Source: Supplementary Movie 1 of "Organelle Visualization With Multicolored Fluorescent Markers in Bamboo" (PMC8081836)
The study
The authors set up transient gene expression in protoplasts (cells with the wall digested away) from culms and leaf sheaths of moso bamboo seedlings, and use it to study where fluorescently tagged proteins are located.

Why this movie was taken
It is part of a test of the system on uncharacterized bamboo proteins. A protoplast was transformed by PEG with PeManI-mRFP, a putative moso bamboo class I alpha-mannosidase fused to monomeric red fluorescent protein. Red reports the fusion protein; no other channel is shown. No drug treatment is mentioned. Live confocal imaging, generally 8-12 h after transformation with a 63x water lens; single panel. Whether it is one optical plane is not stated. The printed clock runs from 0 to about 3 min 25 s over 80 frames (about 2.6 s apart). Scale bar 25 µm.

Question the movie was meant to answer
How is the tagged protein distributed in the living cell, and does that distribution change over time?

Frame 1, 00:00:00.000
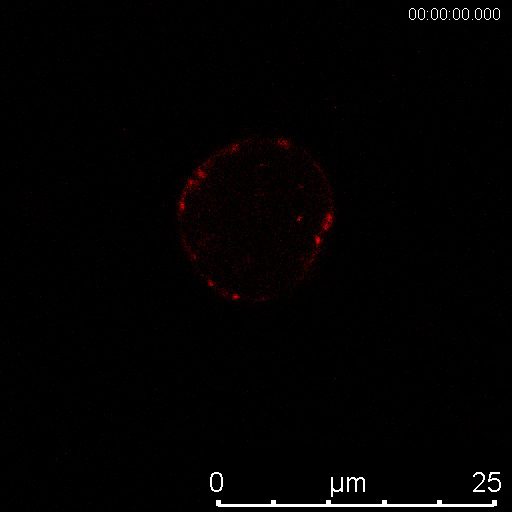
This bamboo protoplast is transiently making PeManI-mRFP, a putative class I alpha-mannosidase. In other plants, such enzymes are membrane proteins made in the ER, and several act in the early Golgi, trimming mannoses from the N-glycans of passing glycoproteins. Plant Golgi are not one ribbon beside the nucleus but many separate stacks, each about a micrometre across, carried along actin by myosin XI while staying close to the ER. The movie asks whether the fusion protein occupies such bodies, and whether they travel or its distribution shifts over minutes.

At the start, the fusion protein is concentrated in roughly ten discrete bodies, about 0.5–1.5 µm across, spaced unevenly around the periphery of a rounded cell about 14 µm wide. That size and scatter fit Golgi stacks, though without a second marker, post-Golgi compartments or aggregates remain possible. Nearly all lie in a thin cortical layer, so a large central vacuole probably fills the dark interior; a few small interior spots may sit in cytoplasm crossing it or lying over it. A weaker signal links the bodies along the rim, possibly newly made protein still in cortical ER, although the plasma membrane or blur could contribute. One frame cannot yet show movement.

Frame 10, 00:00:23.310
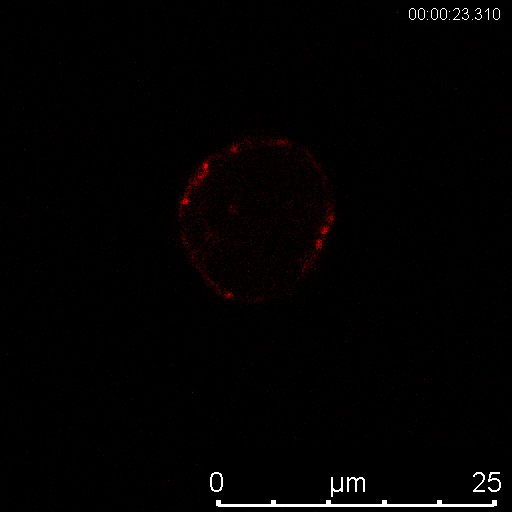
Most cortical bodies carrying PeManI-mRFP persist and barely travel. Over 23 s most creep only about 0.4–0.8 µm along the rim, some 0.02–0.03 µm/s, and the trio on one flank keeps its order while spreading slightly. Most shifts run the same way around the cell, so slight rotation of the protoplast could contribute, but the bodies at the top hardly move, which argues against simple rigid rotation. In other plant cells, Golgi stacks alternate between pauses near the ER and fast myosin-driven runs; these cortical bodies behave like the paused kind, probably held by ER or cortical attachments. One small body between the left and bottom ones is an exception: it dims in place and is lost by 23 s, more likely by leaving focus than by moving along the rim.

The interior is less steady. Compact spots are visible for only a frame or two, in changing places. They may be bodies carried along cytoplasmic strands or drifting through focus, and sampling every 2.6 s cannot trace them securely. A faint diffuse patch inside the lower-left rim does recur in one place, perhaps ER or a body in thicker cytoplasm. Overall, the fusion protein stays in bodies plus a faint rim, with no redistribution.

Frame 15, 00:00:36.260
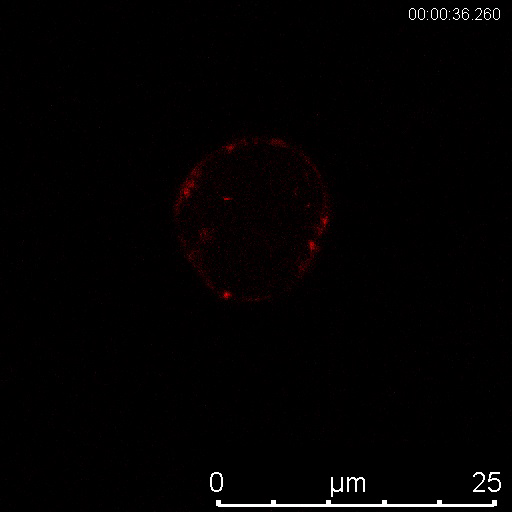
Two groups of cortical bodies now behave differently, so their motion is controlled locally. On the upper-left flank, the bodies converge. The upper part appears to hold two partly resolved members, which shift about 1–1.2 µm along the rim toward the lower body while it moves about 0.9 µm the other way. The space between the lower body and the brightest part of the upper group shrinks from about 3.6 µm to under 1 µm, mostly within 8 s. Opposite movements rule out cell rotation as the main cause. If the two members keep their identities, each averages roughly 0.1 µm/s; if a single bright body made the whole journey, nearer 0.2 µm/s. Pulling by myosin on actin or by moving ER is probable. The bodies look clustered rather than fused.

The opposite trio stays nearly still, consistent with attachment. Its middle member only dims in the last frame, when the whole cell is jolted sideways by 0.2–0.5 µm, so disassembly is unlikely.

Interior spots still come and go, one now a thin streak that probably moved during scanning. The diffuse patch inside the lower-left rim stays in place.

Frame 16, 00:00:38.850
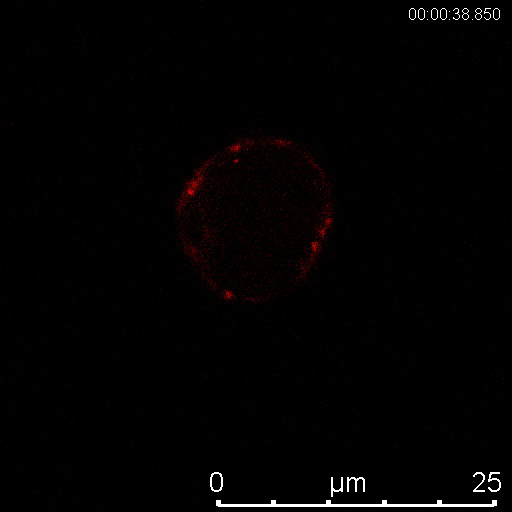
The cortical bodies carrying PeManI-mRFP hold their arrangement over these 2.6 s. Bodies all around the rim shift together by about 0.2–0.5 µm, undoing the sideways displacement of the previous frame and returning to where they were before it. This was a brief jolt of the whole sample, and neither drift of the protoplast nor organelle transport. The upper-left bodies stay clustered through it, so their approach has at least paused. The middle body of the opposite trio is distinct again between its neighbours, so its dimming accompanied the jolt and it had not disassembled.

The interior is less stable. The streak is gone, and a compact spot now lies just beneath the upper rim, about 3.5 µm away. If it is the same body, it averaged roughly 1.3 µm/s, plausible for a myosin-driven Golgi run in other plant cells, but two different bodies would look the same at this sampling. The diffuse patch inside the lower-left rim is less compact but still present.

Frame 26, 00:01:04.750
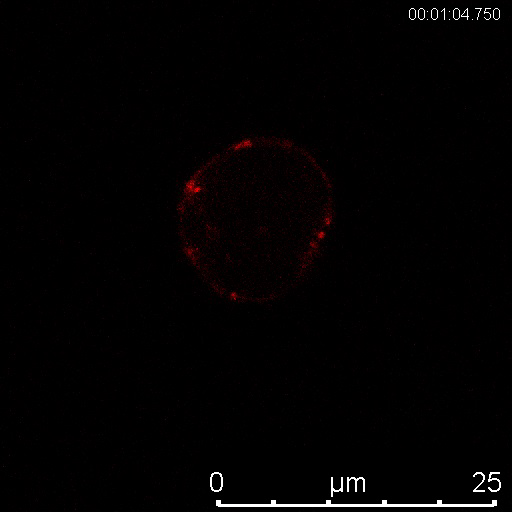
The PeManI-mRFP bodies remain a largely settled cortical population over these 26 s, but the rim gains a new one. At the lower-left rim a body becomes distinct from about 47 s, creeps about 0.6 µm upward along the rim while brightening to a peak at 57 s, then dims but stays. It more likely came into focus or arrived along the cortex than was newly built in seconds. On the upper-left flank the clustered bodies pack tighter, one member lying just inside the rim. At least two remain distinguishable, so this is clustering without evident fusion.

At the top, one body becomes a pair about 1.1 µm apart between roughly 47 and 52 s, then closes to about 0.7 µm. A spot lies about 2 µm inside that rim at 49 s and is gone as the newcomer brightens, so delivery from the interior is possible, though arrival along the cortex or from another depth is not excluded. The opposite trio keeps its order and the bottom body creeps only about 0.5 µm, consistent with tethering.

Compact interior spots at 41 s, near the site of the earlier streak, and at 47 s mid-cell are probably mobile bodies. The diffuse interior patch stays put and is clearest around 47–54 s, as a stationary structure passing through focus would be.

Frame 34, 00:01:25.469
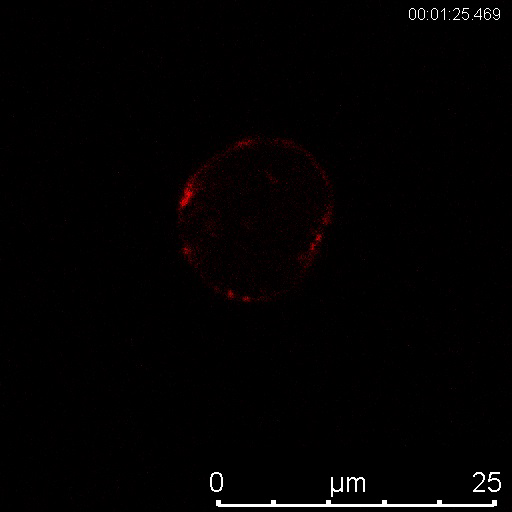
The PeManI-mRFP bodies continue local rearrangement within a stable overall pattern. The upper-left group stretches down the rim over 21 s. Its leading edge advances about 1.5 µm, its inner member falls into line with the others, and a faint part stays near the original site. At 80–85 s, two bright peaks about 0.75 µm apart can still be made out, so the elongated group is probably several packed bodies and not one fused body. Because the opposite trio keeps its order, with only its lower two members drawing slightly closer, this is local movement, perhaps drag by shared ER or actin.

At the bottom, a second body appears beside the resident one by about 75–78 s and stays roughly 1.4–1.5 µm away, having arrived along the cortex or from another depth. The lower-left rim body persists.

A compact interior spot can be followed over three successive frames, from 70 to 75 s. If it is one body, it covers about 2.5 µm in the first step, near 1 µm/s, then turns and slows to about 0.5 µm/s, looks double at 75 s and vanishes. That is faster than the cortical bodies and close to average Golgi speeds of 0.7–1 µm/s in leaf cells of other plants [PMC8514473]. The diffuse patch persists, supporting a stationary structure.

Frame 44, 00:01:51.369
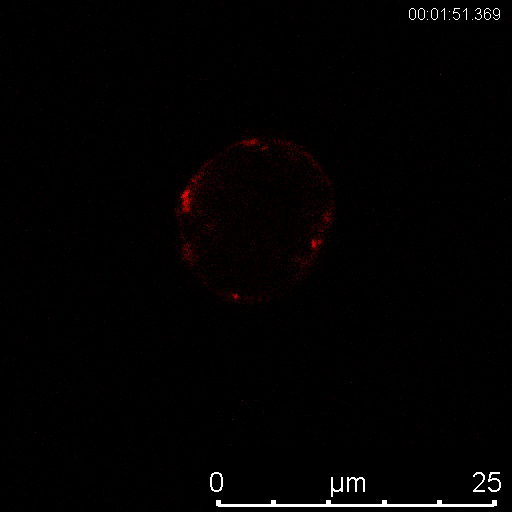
The PeManI-mRFP bodies keep regrouping locally, and this time it is the steadier flank that rearranges. The lower two members of the trio opposite the upper-left cluster, about 1 µm apart at first, close to roughly 0.7 µm between 93 and 98 s, mainly because the middle one moves toward the lower. By 104 s they cannot be separated and remain together as a bright, uneven body, while the upper member stays put. Tethering on this flank therefore allows short moves. Pulling by actin–myosin or by moving ER is plausible, but close packing cannot be distinguished from fusion here.

The upper-left cluster's main mass stops, but its lower end creeps on by about 0.5 µm. By the end three peaks roughly 0.6 µm apart lie along the rim, so it still holds several members. At the bottom, the newcomer dims gradually and is lost by the end, more likely leaving focus than dissolving, while the resident body creeps about 0.5 µm. The lower-left rim body blurs but keeps its place.

Two bright interior spots appear together at 96 s about 1.4 µm apart, and by 98 s only one fainter spot is left, about 1 µm from the nearer. They may be bodies following one another along a strand, though their paths cannot be followed further. The overall cortical distribution is unchanged.

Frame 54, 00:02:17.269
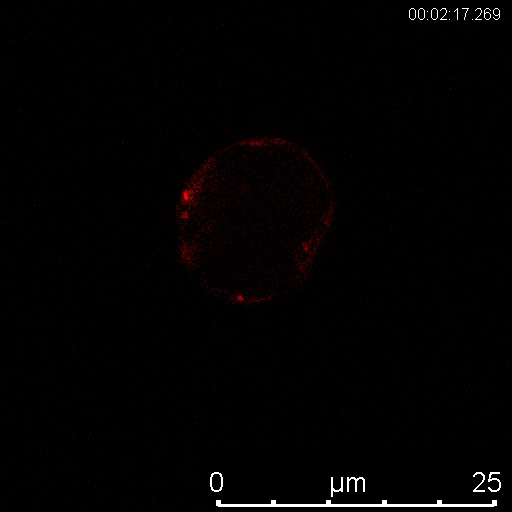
The upper-left cluster of PeManI-mRFP bodies comes apart, so at least two members had stayed separate while packed together, weakening the fusion alternative. Three lobes line the rim at about 117–122 s. By 124 s the middle lobe is no longer distinct and a smaller lower body stands alone, its gap to the upper body about 1.3 µm, then 1.7 µm by 127 s, where it holds. The lower body itself barely moves meanwhile, so the gap opens mainly because the middle member joins the upper one or leaves focus, as tethering of the lower body would allow.

On the opposite flank, the bright body formed by the lower two trio members shifts about 0.7 µm inward from the rim and toward the bottom and dims, mostly after 124 s. It may be leaving focus or entering thicker cytoplasm, since a diffuse band, perhaps ER, is clearer beside it. The top body also spreads into a low streak, and haze broadens inside the upper-left rim. A focus change, possibly with bleaching, could explain this without protein moving from bodies into ER, and the bottom body stays compact, creeping about 0.5 µm.

A bright compact spot lies well inside the upper rim at 122 s only, so mobile interior bodies are still passing.

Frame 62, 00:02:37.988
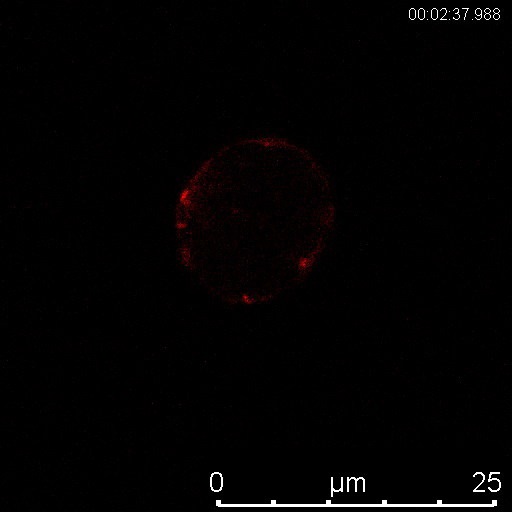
Two PeManI-mRFP bodies move along the cortex in short steps. On the upper-left flank, the smaller body released from the cluster pulls away, its gap to the nearly still main body widening from about 1.7 to 2.5 µm, mostly between 140 and 150 s. The earlier hold was therefore only a pause. On the opposite flank, the lower body slides about 1.4 µm toward the bottom, some 1.1 µm of it in the first 8 s (roughly 0.14 µm/s), then almost stops. These two movements run in opposite senses around the cell, so in-plane rotation cannot explain both. Brief release from a tether, then drag by actin–myosin or ER, probably can.

The opposite body also brightens and becomes compact again, favouring a focus change over loss of protein to explain its earlier dimming, whereas the upper member of the former trio has dimmed to well under half its starting signal. The top body creeps about 0.9 µm and the bottom body about 0.5 µm.

Small spots beneath the upper rim at about 148, 153 and 155 s lie successively further along it. One body could link them, covering the last step at about 0.8 µm/s, but this is unproven. The fusion protein remains in bodies plus a faint rim.

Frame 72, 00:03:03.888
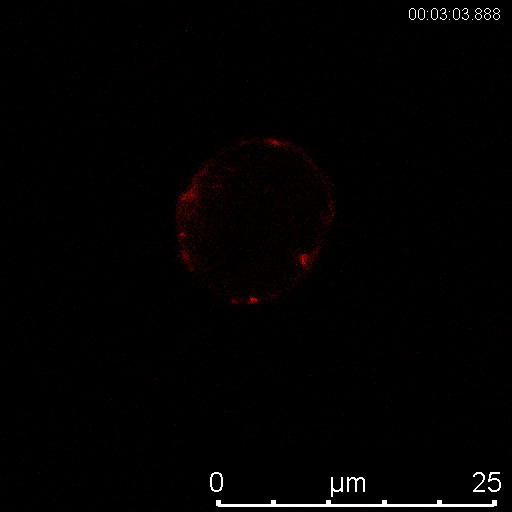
The PeManI-mRFP bodies stay in the cortex, where individual bodies still shift in short steps. The small body freed from the upper-left cluster moves another 0.8 µm away, in two steps separated by a hold of about 15 s, fitting repeated release and recapture by a tether. The main cluster briefly shows two members about 1.1 µm apart at 179 s, further evidence against complete fusion, then blurs into the surrounding haze, probably through a focus change. The top and bottom bodies each creep about 0.6 µm in opposite senses around the cell, so rotation is not the cause.

The lower body opposite has stopped and becomes broader and lobed, as expected if the two former trio members are only packed together. A second bottom body emerges from about 171 s, perhaps the one lost earlier.

Interior spots at 166 and 171 s lie about 5.5 µm apart; if they are one body, it averaged about 1 µm/s, compatible with myosin-driven transport, but the link is unproven.

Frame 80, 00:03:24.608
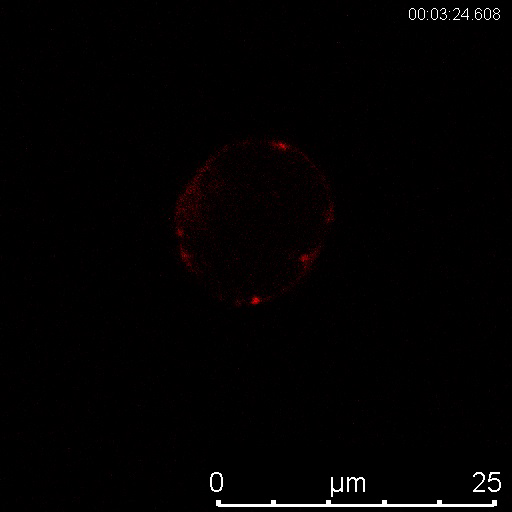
The PeManI-mRFP bodies stay cortical, but the upper-left main cluster loses its compact form in stages. It is already blurred at 189 s, briefly sharper at 192 s, and from 194 s fades into broad haze that remains to the end. Its peak falls to about half over this interval, while signal over the surrounding region drops by only about a fifth. The protein has therefore mostly spread in the image and not vanished. Because other rim bodies stay compact, a local change in depth or in the tilt of the cortex is the likeliest reason, more so than a whole-cell focus shift. Dispersal of bodies or release of protein into ER would also keep the signal there, and cannot be excluded.

The small body freed from that cluster dims and returns while barely moving, consistent with recapture by a tether. The top body creeps about 0.7 µm along the rim, mostly between 186 and 197 s, still far below fast myosin-run speeds. The lobed body opposite holds its place, and the second bottom body fades almost completely. A compact spot just inside the lower-left rim at 199 s is gone in the next frame, probably a mobile body.

Over the whole movie, the fusion protein remains in local, intermittently moving bodies plus a faint rim, without clear lasting redistribution. That fits Golgi stacks but cannot prove Golgi identity without a second marker.

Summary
This bamboo protoplast keeps PeManI-mRFP in separate small bodies within its thin cortical cytoplasm, around what is probably a large central vacuole. At 0 s roughly ten bodies occupy the rim, joined by a weaker signal that may be protein still in the ER. Most then creep at tens of nanometres per second, interrupted by short steps, probably because tethers to ER or cortex alternate with drag by actin–myosin or moving ER. The upper-left bodies come together by about 36 s, stretch down the rim until about 85 s, and leave a distinct lower member from about 124 s, which steps away after 140 s. A lower-left rim body appears from about 47 s. Two bodies of the opposite trio pack together by 104 s, then slide as a unit mainly at 137–146 s. Interior spots come and go, perhaps as faster bodies in cytoplasmic strands. The main upper-left cluster blurs in stages from about 176 s and is only haze by the end. Fewer compact bodies remain visible then, but total signal falls only about 14%, so clustering and focus probably matter more than loss of protein.

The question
The movie answers this partly. In this cell, the fusion protein clearly occupies discrete cortical bodies plus a faint rim, and this pattern is still present at 38.9, 85.5, 158.0 and 204.6 s. What changes is where individual bodies sit: they creep, cluster and separate, as comparing 85.5 s with 158.0 s shows for the upper-left group. No lasting transfer of protein to another compartment is established. The late upper-left haze at 204.6 s keeps most of the signal of the cluster it replaces; a local depth effect is likely, though dispersal or release into ER is not excluded. Body size, scatter and intermittent movement fit Golgi stacks, but identity needs a second marker. Fast interior movement is poorly resolved at 2.6 s sampling.

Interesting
First, bodies cluster for over a minute and at least some separate again (about 36 to 124 s). They may share an ER or actin domain without fusing; in other plant cells, golgin tethers help hold Golgi bodies to the ER [PMC5853478]. I am fairly confident of the separation, less so of the cause. Photoconverting one member would show whether contents mix, and an ER marker whether they share a site.

Second, cortical bodies creep while interior spots may reach about 1 µm/s, best seen at 70–75 s. Strands may be transport tracks and the cortex a holding zone. Confidence is low to moderate, because spots follow one another between frames only somewhat more often than chance would give. Faster volumetric imaging, with and without latrunculin B or myosin XI inhibition, would test it.

Third, from about 100 s, bodies on all four sides drift away from the upper-left region and toward the lower right: the top body by about 3 µm, the bottom by about 2 µm, with the left and right bodies moving down opposite flanks. This could reflect polarized actin or cortical flow and is not in-plane rotation. Slow rolling of the protoplast, imaged off its equator, could also carry bodies one way, although the lower-left rim signal stays in place, which argues against it. Confidence is low, with few bodies in one cell. Tracking many cells in three dimensions with a Lifeact reporter would show whether the pattern repeats and follows actin.

